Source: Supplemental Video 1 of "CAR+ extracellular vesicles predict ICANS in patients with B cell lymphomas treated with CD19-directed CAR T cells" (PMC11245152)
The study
The authors culture human T cells carrying a chimeric antigen receptor against CD19 (19BBζ.CAR T cells) with or without CD19+ target cells, and measure vesicles carrying the receptor in the culture fluid. They also study plasma from patients with B cell lymphoma given CD19 CAR T cells.

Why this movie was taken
It is part of the basic description of the coculture. 19BBζ.CAR T cells are filmed with CD19+ KOPN8 target cells. Targets are stained beforehand with the red membrane dye PKH26; the CAR T cells are not said to carry a dye. Transmitted light (grey) is merged with fluorescence. The methods also list Sytox Green, a nucleic acid stain that enters cells with damaged membranes, or eGFP; Sytox Green probably applies here, but the caption does not say. Confocal, 20x objective, 37°C, 5% CO2, one image every 5 min for at least 16 h. No clock or scale bar is visible in the two frames seen; the first and last show different cell arrangements, so the field may change.

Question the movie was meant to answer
How do CAR T cells and CD19+ target cells behave when cultured together, and does either cell type change over time?

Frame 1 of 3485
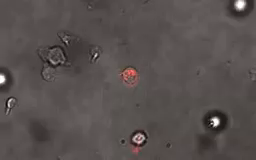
This coculture pairs a killer cell with its prey: human T cells carrying 19BBζ.CAR, and KOPN8 B-lineage leukaemia cells displaying CD19. The receptor joins an antibody-derived CD19-binding domain to 4-1BB and CD3ζ signalling tails, so contact can activate a T cell without peptide–MHC recognition. In other work, such T cells crawl, stop on a target, form a synapse and release perforin and granzymes; membrane and receptor can also pass between the partners or leave in vesicles. The film asks how the two populations meet and whether either changes.

At the start, one PKH26-stained KOPN8 cell is round, with dye at its rim and in internal patches, probably membrane already taken up by endocytosis. No unlabelled cell touches it, so killing has not visibly begun there. Several unlabelled cells, presumably CAR T cells, are polarised, with a rounded body and narrow tail resembling the uropod of a crawling lymphocyte. Others cluster around a larger unlabelled cell, perhaps an activated T cell or a poorly stained target. Another round, refractile cell has PKH26 signal over it and in a small adjacent patch, which could be a bleb, debris or transferred membrane. No clear Sytox-like nuclear signal marks a dead cell, but one still cannot establish motility or viability.

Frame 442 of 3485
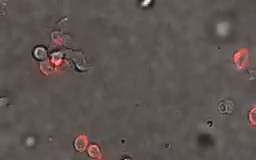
The CAR T cells are now engaging their prey: a loose group of PKH26-stained KOPN8 cells gathered first, and unlabelled, presumably CAR T, cells then joined it. The new targets probably settled or drifted in, since they arrive too abruptly to be explained by division. A large unlabelled cell nearby rounded, then elongated toward the group. Unlabelled cells now press against the targets, one drawn out into a long, curved body. This favours the earlier idea that the large cell was an activated T cell, though its identity cannot be followed with certainty. CAR binding to CD19 is probably holding the contacts and driving actin remodelling.

In the cluster, PKH26 has become patchy, with an intense spot and a smaller patch beside a mostly unlabelled cell. Membrane transfer, target damage or overlapping cells could each explain this. Targets outside the cluster, including a neighbouring pair, keep dye at the rim. No clear Sytox-like nuclear signal appears, so contact is evident but killing is not yet shown.

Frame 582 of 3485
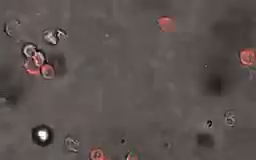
The cluster is holding its contacts while one of its T cells changes shape against the targets. The long, curved unlabelled cell spread into a teardrop beside the KOPN8 cells and then rounded up. In the last image it cannot be seen, but the shadow of a floating cell lies exactly there, so this single image is no evidence that it let go. A round unlabelled cell has stayed attached throughout, and another remains wedged against the targets, probably held by CAR–CD19 bonds and adhesion molecules.

PKH26 between these cells keeps changing shape, and some now overlies the wedged cell. Membrane transfer remains possible, but overlap is not excluded. The two targets below keep recognisable outlines, one with a clear rim, which weakens the idea that patchy dye meant their destruction. Just above the cluster, the PKH26 patch on an irregular cell or cells vanished and returned from image to image, so its absence now is probably focus or overlap, not separation from stained material. No convincing Sytox-like nuclear signal appears, so killing remains unproven.

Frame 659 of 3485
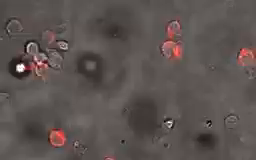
The coculture is filling from above, so new contacts form by landing, while the T cells already at the cluster keep theirs. The refractile sphere below the cluster came into focus as a PKH26-stained KOPN8 cell, and another stained cell landed beside the lone target in the open area. This supports settling, not division, as the source of new targets.

The unlabelled teardrop cell, presumably a CAR T cell, was seen beside the cluster again as soon as the floating cell's shadow had passed. It stretched thin along the targets, then became oval, so its contact has lasted. The lower target changed most: its rim collapsed, partly re-formed, then became ragged again, with PKH26 concentrated toward the T-cell contacts. Pulling by the T cells' actin, membrane transfer or early injury could each explain this; without a convincing Sytox-like signal, lysis is unproven. Just above, a rounded cell again shows PKH26, so the earlier apparent loss was temporary. Another refractile cell now obscures the cluster's left target.

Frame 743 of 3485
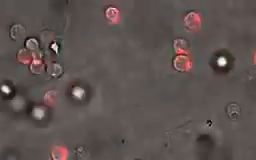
The KOPN8 cells are enduring T-cell contact, and more of them keep arriving. In the cluster, the lower target that looked ragged has regained a round outline with a clear rim. The left target, uncovered as the refractile cell slid off it, went from ragged to round too. That recovery weakens the early-injury reading and fits reversible deformation, probably by the T cells' actin pulling and pushing, although focus may contribute. The round unlabelled cell stays attached, so persistent contact has not produced visible lysis or a convincing Sytox-like signal.

The oval unlabelled cell stretched thin along the cluster, then rounded beside the lower target, probably scanning it while staying adhesive. The departing refractile cell settled just below as a PKH26-stained target, and others came into focus near the separate pair and in the upper open area.

That pair remains joined, with PKH26 now strong at their border. With no clear unlabelled partner there, patchy dye alone cannot identify a CAR synapse; membrane overlap or internalised dye would also explain it.

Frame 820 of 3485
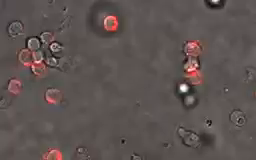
The separate KOPN8 pair has become a three-cell chain, probably by drift and adhesion between targets. The stained cell above approached and joined, fastest late in the interval. The middle cell is the same stained target that stood alone before a neighbour landed beside it, so it is a KOPN8 cell even though its far side now looks mostly unlabelled. It became compact, then narrowed between its neighbours, with intense PKH26 against the lower one. Squeezing between two adhering cells, with stained membrane or endosomes gathered at the contact, would explain this; no unlabelled partner is visible. The lower target has become less round, but earlier recoveries caution against calling this injury.

At the cluster, the mobile unlabelled cell spread, contracted and elongated again while staying close, whereas the two main targets keep their rims. Farther away, another unlabelled cell went from thin and stretched to compact, then pear-shaped, as expected of a crawling lymphocyte. No convincing Sytox-like signal accompanies these contacts, so killing is still unproven.

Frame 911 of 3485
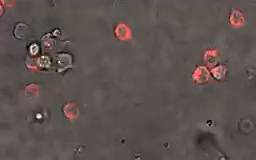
Contacts are rearranging in both groups, and the cluster's lower target is now the best candidate yet for injury. It lost its crisp PKH26 rim, became compact and dark-edged, then within one image turned coarse and granular with its PKH26 signal about halved. Shortly before, the wedged cell, with PKH26 over it, slid up from between the targets onto the round attached cell, whose edge at first still showed behind it, and rounded into a small refractile body there. A dying target, cortical contraction or overlap could each explain the granular look; without a lasting Sytox-like nuclear signal, lysis is unproven.

The mobile unlabelled cell spread thin away from the cluster, contracted, then extended back and broadened beside the granular cell, consistent with a CAR T cell repeatedly scanning. Another crawled toward the lower edge.

The three-cell chain folded quickly into a triangle as its middle member swung sideways, then stayed joined. That cell now shows diffuse PKH26 and tapers toward its partners, as a KOPN8 cell squeezed between adhering neighbours would.

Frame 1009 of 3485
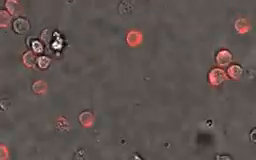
The KOPN8 cells are behaving as loosely attached passengers, while the T-cell-containing cluster stays anchored. Isolated targets and the three-cell group shifted broadly the same way while the cluster hardly moved, so fluid drift could also have assembled the earlier chain. The group's tapered cell filled out and rounded up, and all three now show PKH26 at their margins, as expected of three adhering KOPN8 cells.

In the cluster, the granular cell quickly regained a smooth, round outline and some rim dye, weakening its case for lysis. The mobile unlabelled cell contracted, stretched away, compacted, then became a knobbly, refractile mass. Strong cortical contraction, blebbing during T-cell death, or overlap with the small cell above could explain this.

Below, the bright out-of-focus body settled as a speckled, PKH26-positive cell or remnant, probably damaged before arriving. Even this body shows no Sytox-like signal, so the stain may not be displayed in this movie, and its absence elsewhere cannot rule out death. No attack is visible, and CAR T killing remains unproven.

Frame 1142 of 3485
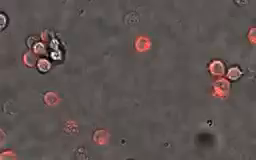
The mobile unlabelled cell is still active. Its refractile mass spread into a pointed wedge, compacted, stretched away again, then folded against the cluster. These repeated reversals favour a contracting, crawling CAR T cell over my earlier death reading, although overlapping cells now make its boundary uncertain. Fine processes beside the upper stained cell appeared and withdrew, probably membrane extensions from an adjoining T cell.

The KOPN8 triplet stays joined, but its lower member concentrated PKH26 on its outer side, put out fine projections late, and ended with a ragged margin. The side member rounded up and became refractile, with a small point toward a faint, unlabelled neighbour. Cortical remodelling or early injury could explain these changes; neither cell has a clear Sytox-like signal.

The isolated target below the cluster also became angular, then mostly round again, with no visible T-cell contact. Reversible deformation therefore cannot by itself be credited to T-cell pulling, as I suggested earlier. Isolated targets kept drifting in one direction while the cluster stayed anchored.

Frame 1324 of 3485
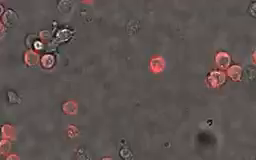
The mobile unlabelled cell is pulling out of the cluster without fully letting go, as a crawling CAR T cell would when it extends its front faster than its rear adhesions release. It reached outward, bunched up, then stretched away, ending as a ruffled body with a narrow trailing process still touching the cluster. The two main KOPN8 targets left behind keep PKH26 rims. The small cell between them and the round attached one, probably the formerly wedged cell, has become smaller and strongly refractile, while the round cell's edge still shows behind it; rounding up, lifting off or shrinkage during death could each explain this, with no clear Sytox-like signal to decide.

The triplet's lower target quickly regained a round outline, weakening my injury reading, but then gathered PKH26 repeatedly at its outer pole and now bears a lobed, stained bulge. Cortical contraction or blebbing is likely; no T cell is visible there. The side member rounded up beside its faint unlabelled neighbour.

Elsewhere, two unlabelled cells elongated and then shortened, consistent with searching T cells, while the isolated targets mostly drifted passively.

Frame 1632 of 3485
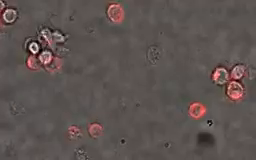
The T-cell contacts are tightening again, because the crawling T cell has apparently brought another cell in. Its spread front reached a faint, round unlabelled cell hovering beyond the cluster, which at once came into sharp focus. The two then moved back together, the first wrapped as a thin crescent around the second; capture is likely, though chance settling could look similar. Over about nine images the round cell moved down between the two main KOPN8 targets and pressed against the lower one, while the crawling cell spread and contracted above. The lower target lost its crisp, round rim and now lies partly beneath the newcomer. Some PKH26 overlies the newcomer too, so compression, membrane transfer and overlap all remain possible.

The triplet rotated but stayed joined. Its lower member's lobed bulge smoothed out early, favouring reversible cortical contraction over injury. PKH26 then gathered at the outer poles of the lower and upper members, perhaps as stained membrane or endosomes polarised. The side member became angular and dimmer, then rounded again.

Isolated targets and a granular unlabelled cell drifted in parallel, so not all movement by unlabelled cells is crawling. No convincing Sytox-like nuclear signal shows killing.

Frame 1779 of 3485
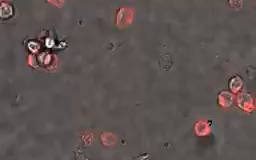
The CAR T cells keep working the anchored cluster, while KOPN8 cells elsewhere drift and change shape by themselves. Above the main targets, unlabelled cells stretched outward, drew into a compact refractile wedge, lengthened again, then contracted, leaving a small side arm. This is probably actin-driven scanning by adherent T cells, though their boundaries overlap. The round cell between the targets stayed wedged there, ending with a band of PKH26 along one side; membrane transfer and overlap remain unresolved.

The triplet rotated, fastest in the second half, without breaking up. In two members PKH26 stayed gathered opposite the shared contacts and turned with the cells, which strengthens the idea of a stable cell polarity, perhaps clustered endosomes or folded membrane. The isolated upper target became angular and then elongated with no T cell touching it, again showing that deformation alone is not attack. Stationary specks confirm that the targets really drift. No convincing Sytox-like signal marks killing.

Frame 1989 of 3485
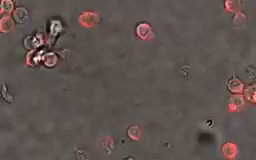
The CAR T cells are moving under their own power against a background of passive drift. At the left edge, an unlabelled cell alternately compacted and stretched, then slid late in the direction opposite to the drifting targets, so that is true crawling. In the cluster, the refractile wedge lengthened outward, broadened into an angular body, then drew away, leaving a thick stalk attached. Adhesions at its rear, perhaps including CAR–CD19 bonds, probably still hold it. Below, a round cell with a clear PKH26 rim now occupies the lower target's position. This may be the target recovering, but overlap with the wedged cell hides its identity.

The triplet stays joined. Its upper member regained dye around its rim and put out a thin projection, while the lower one gathered PKH26 into an outer bulge and became ragged. The isolated upper target also gained a small stained protrusion without T-cell contact, consistent with blebbing, spontaneous or from earlier damage. The drifting granular unlabelled cell dwindled to a crescent, possibly degenerating or defocusing. No convincing Sytox-like signal shows lysis.

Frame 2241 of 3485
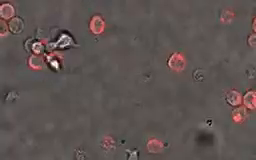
The CAR T cells are probing the anchored KOPN8 cells from changing angles, and the targets still survive contact recognisably. The tethered unlabelled cell compacted, swung around the cluster, stretched outward, spread broadly over the lower target, then quickly narrowed again to a pointed body on a stalk. Keeping hold at one end while the other extends suggests actin-driven scanning around lasting adhesions.

The refractile wedged cell slipped below, then back between the two main targets, apart from the rimmed lower target, which supports that target's earlier recovery. The wedged cell then elongated over it, leaving only part of its PKH26 visible; compression, membrane transfer and overlap remain possible. The left target's rim is now open toward the T cells, probably for similar reasons.

Away from T cells, the drifting upper target lost its protrusion, became angular, then rounded, arguing against progressive damage. The crescent-shaped unlabelled cell regained a round outline, so it was probably defocused or turned rather than degenerating. The triplet persists, and no convincing Sytox-like signal marks killing.

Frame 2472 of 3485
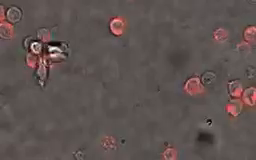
A KOPN8 cell has met the round, granular unlabelled cell in the open area, giving a new contact to watch. The target drifted in and touched late, while the unlabelled cell shifted little and stayed round, so this is probably a passive encounter with no sign of T-cell pursuit. The target now tapers toward its neighbour, suggesting adhesion, but it was angular before contact.

In the cluster, the tethered unlabelled cell pulled its ruffled front back over the lower target, stayed compact, then extended outward again late. A second cell, apparently the one wedged between the main targets, reached below them, bunched up and stretched again to a point. This favours an active T cell, though overlap obscures its boundary. The left target's PKH26 is now more diffuse, without proving injury.

The triplet's side member narrowed, gathering PKH26 toward its partners, while the lower member kept its outer patch. Polarisation therefore need not face away from contacts. No convincing Sytox-like signal shows killing.

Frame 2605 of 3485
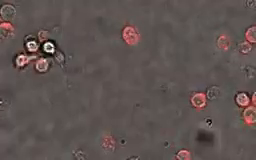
The T cells have loosened the anchored cluster without visibly destroying the KOPN8 cells they had covered. The tethered unlabelled cell contracted and reached outward repeatedly, then apparently rounded into a strongly refractile body, beside which a slender unlabelled process or cell now lies. The lower wedged cell swung sideways and back between the targets before the cluster abruptly opened late, within one image. The rimmed, round cell on the right is probably the lower target. The stained body on the left lies just outside the left target's former place and is joined to the centre by a pale bridge, so it is probably the wedged T cell, which swung across and now overlaps that target's PKH26; transferred dye or a displaced target remains possible. The left target's complete rim, seen just before, can no longer be made out.

In the open-area pair, the target briefly bulged toward the granular unlabelled cell, then rounded up. They stayed in contact while drifting together, which supports adhesion, but shared flow would look similar; no attack is evident. The triplet's lower member lost much of its outer dye patch, so that polarity is reversible too. Near it, a stationary unlabelled cell became ragged among small specks, perhaps degenerating or defocusing. No convincing Sytox-like signal shows killing.

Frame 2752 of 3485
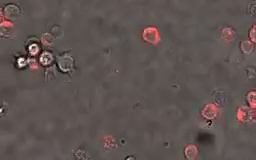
The cluster's T cells are pulling free and gripping again, and in doing so they expose a possible casualty. The slender unlabelled cell spread and stretched far out on a faint stalk, then contracted back toward the cluster, elongated and finally broadened against the right-hand stained cell with several spikes. Such reversals fit actin-driven crawling, the spikes being protrusions or retraction fibres.

On the left, the unlabelled body stretched away from intense PKH26, swung around that anchor and compacted again, as a T cell would. The PKH26 it left behind is now a small, irregular patch where the left target had been. The cluster's stained area has fallen to roughly 60% of its value before the cluster opened, while an isolated target's stayed constant, so bleaching is not the cause. A target may be squeezed, covered, lifted out of focus or fragmented. Without a convincing Sytox-like signal, killing remains unproven.

The open-area target swung beneath its granular neighbour, became angular, then rounded while staying close, again without evident attack. The triplet turned, with PKH26 dense again at one outer pole.

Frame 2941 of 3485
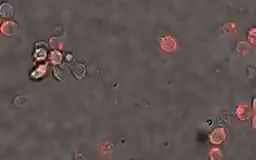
At the cluster, T cells keep scanning while one more target changes its look. The left unlabelled body stretched and compacted repeatedly, ending oval with PKH26 over it; transfer or overlap remains possible. The spiky cell spread thin, then became a teardrop on a stalk, and by the end the whole cluster has begun to shift toward it. Late, the upper stained target's rim opened and its dye condensed into a bar, while a small refractile body appeared nearby, possibly a bleb, a newcomer or a thickening of the stalk. This is possible injury, but an isolated target at far right also abruptly concentrated its PKH26 without T-cell contact, and no convincing Sytox-like signal confirms death.

In the open-area pair, the unlabelled cell lost its smooth edge early, faded, then became a loose field of granules. It may be flattening, leaving focus or degenerating; it faded to a crescent once before and recovered, so death should not be inferred. Its T-cell identity is unproven too. The target drew to a point midway, then became rounder with PKH26 still at its margin, so there is no sign that it was killed.

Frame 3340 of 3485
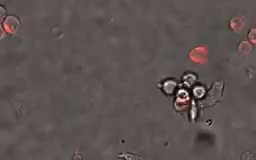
The anchored cluster has broken loose, probably hauled by its own T cells. The spiky unlabelled cell, presumably a CAR T cell, spread thin far ahead, and a fine tether then showed between it and the cluster; the cluster surged after it, fastest midway, and the leading cell later spread broadly in front. The group travelled about 11 cell diameters, roughly four times as far as the drifting isolated target, while specks stayed still, so flow alone is unlikely. CAR–CD19 bonds and adhesion molecules may link leader to passengers.

The upper stained target first recovered a rim, then became ragged, and after the surge could not be recognised. PKH26 across the whole cluster then collapsed within a few images to less than a quarter of its earlier area, while the isolated target stayed equally stained. Now several round, refractile, unlabelled cells surround a single clearly stained cell with banded dye. Target death, membrane transfer or overlap could contribute. However, several cells dimmed almost together, so lifting out of the confocal plane as the cluster compacted is at least as likely; no nucleus-shaped Sytox-like signal confirms killing.

The granular unlabelled cell beside the open-area target regained a round outline, so its fading was probably defocus or flattening. That pair and its stained neighbour drifted down together, and the stained cells left view.

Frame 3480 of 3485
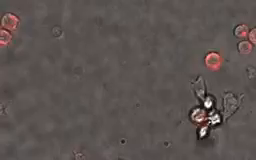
The CAR T cells are still remodelling their cluster from two sides, but their hauling is now less clear. The round unlabelled cell on its left stretched into a rod, fanned out, shortened to a club, swung upward and forked. It is therefore probably a live, crawling T cell, not a target fragment. PKH26 ran along its neck midway and then disappeared there. A pulled thread of target membrane, perhaps a step toward transfer, or overlap would explain this.

The leading cell rounded, then spread again with spikes. The clustered stained cell drifted sideways exactly as far as the isolated target, but also sank about one cell diameter farther, away from the upward forked cell. The two spread cells therefore do not obviously pull it; a small cell that stretches at the lower end, or release of tension, could.

The clustered stained cell became round, then ragged, with PKH26 extending toward its neighbours. The small spindle below shortened and reappeared, briefly carrying PKH26, possibly as overlap, a fragment or a squeezed cell. Injury is plausible, but no convincing Sytox-like nuclear signal confirms killing. Free targets keep their rims, so at the end the CAR T cells have shown changing, adhesive contact more clearly than lysis.

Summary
CD19-directed CAR T cells crawl, hold KOPN8 targets and reshape contacts, while most free targets drift. The movie has no clock. It holds about 349 distinct images, which is about 29 h if one was taken every 5 min, but the interval may vary; its clocked companion changes from 2 to 5 min after the first hour. Frames are certain, hours are not. At frame 1, unlabelled, presumably CAR T, cells and one PKH26-stained target lay apart. By frame 442, T cells had joined a target cluster as more targets settled in. Through frames 820–2472, T cells stretched, contracted and swung around this anchored cluster, probably using actin and held by CAR–CD19 bonds and adhesion molecules; near 1340–1440 one apparently drew another unlabelled cell in. Targets deformed and several recovered. A KOPN8 triplet formed elsewhere without clear T-cell help. The cluster opened by frame 2605; by 3340 it had broken loose behind a spread T cell and lost most of its PKH26 area. At frame 3480, two spread unlabelled cells flank refractile bodies around one clearly stained cell. Targets were damaged, covered or lifted out of focus; lysis was not shown.

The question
The movie answers partly. CAR T cells clearly change: they alternate between rounded and stretched forms, keep hold of targets over many images, retract, grip again and apparently haul the group (frames 820, 1632, 2472, 3340). In other work, 4-1BB CAR T cells stayed on single leukaemia cells for about 94 min on average (PMC10837176). Clustered KOPN8 cells deform, and PKH26 area in the cluster falls to roughly 60% by 2752 and to about a seventh after 3181, while an isolated target stays equally stained, which excludes bleaching but not height or overlap. Isolated targets also deform transiently, so shape change alone is not attack. No Sytox-like signal appears anywhere, not even on a dead-looking remnant (995 onward), so its absence cannot exclude killing. Unlabelled cells may include T cells without the CAR. In the companion movie, eGFP-marked CAR T cells also merge into clusters with PKH26 targets among them, and stained area drops by about 95% in 16 h; this fits target loss, though cells leaving and fading dye could contribute. Vesicles are not resolved.

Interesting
1. The cluster travelled about four times as far as a drifting target, behind a tethered T cell, while specks stayed still (2941–3340); later its extra motion no longer followed the spread T cells (3340–3480). T cells may tow adherent targets, exposing neighbours to killing. Confidence is moderate. Label T cells, track beads to measure flow, and block CD19, integrins or actin.

2. PKH26 overlay unlabelled cells, briefly ran along one's neck and then largely vanished from the cluster (1632, 3181, 3361–3409). This could include trogocytosis, by which CAR T cells strip CD19 from lymphoma cells (PMC9252916). Confidence is low; overlap, lifting or dye transfer could mimic it. Use z-stacks with CD19 tagged in targets and CAR tagged in T cells, add a death reporter, then sort T cells for CD19.

3. KOPN8 cells gathered PKH26 at one pole and later redistributed it, apparently without T cells (1324–2752). This may be reversible polarity of endosomes or folded membrane. I am fairly sure of the pattern, not the cause. Film targets alone with endosome and actin markers, with and without blebbistatin.

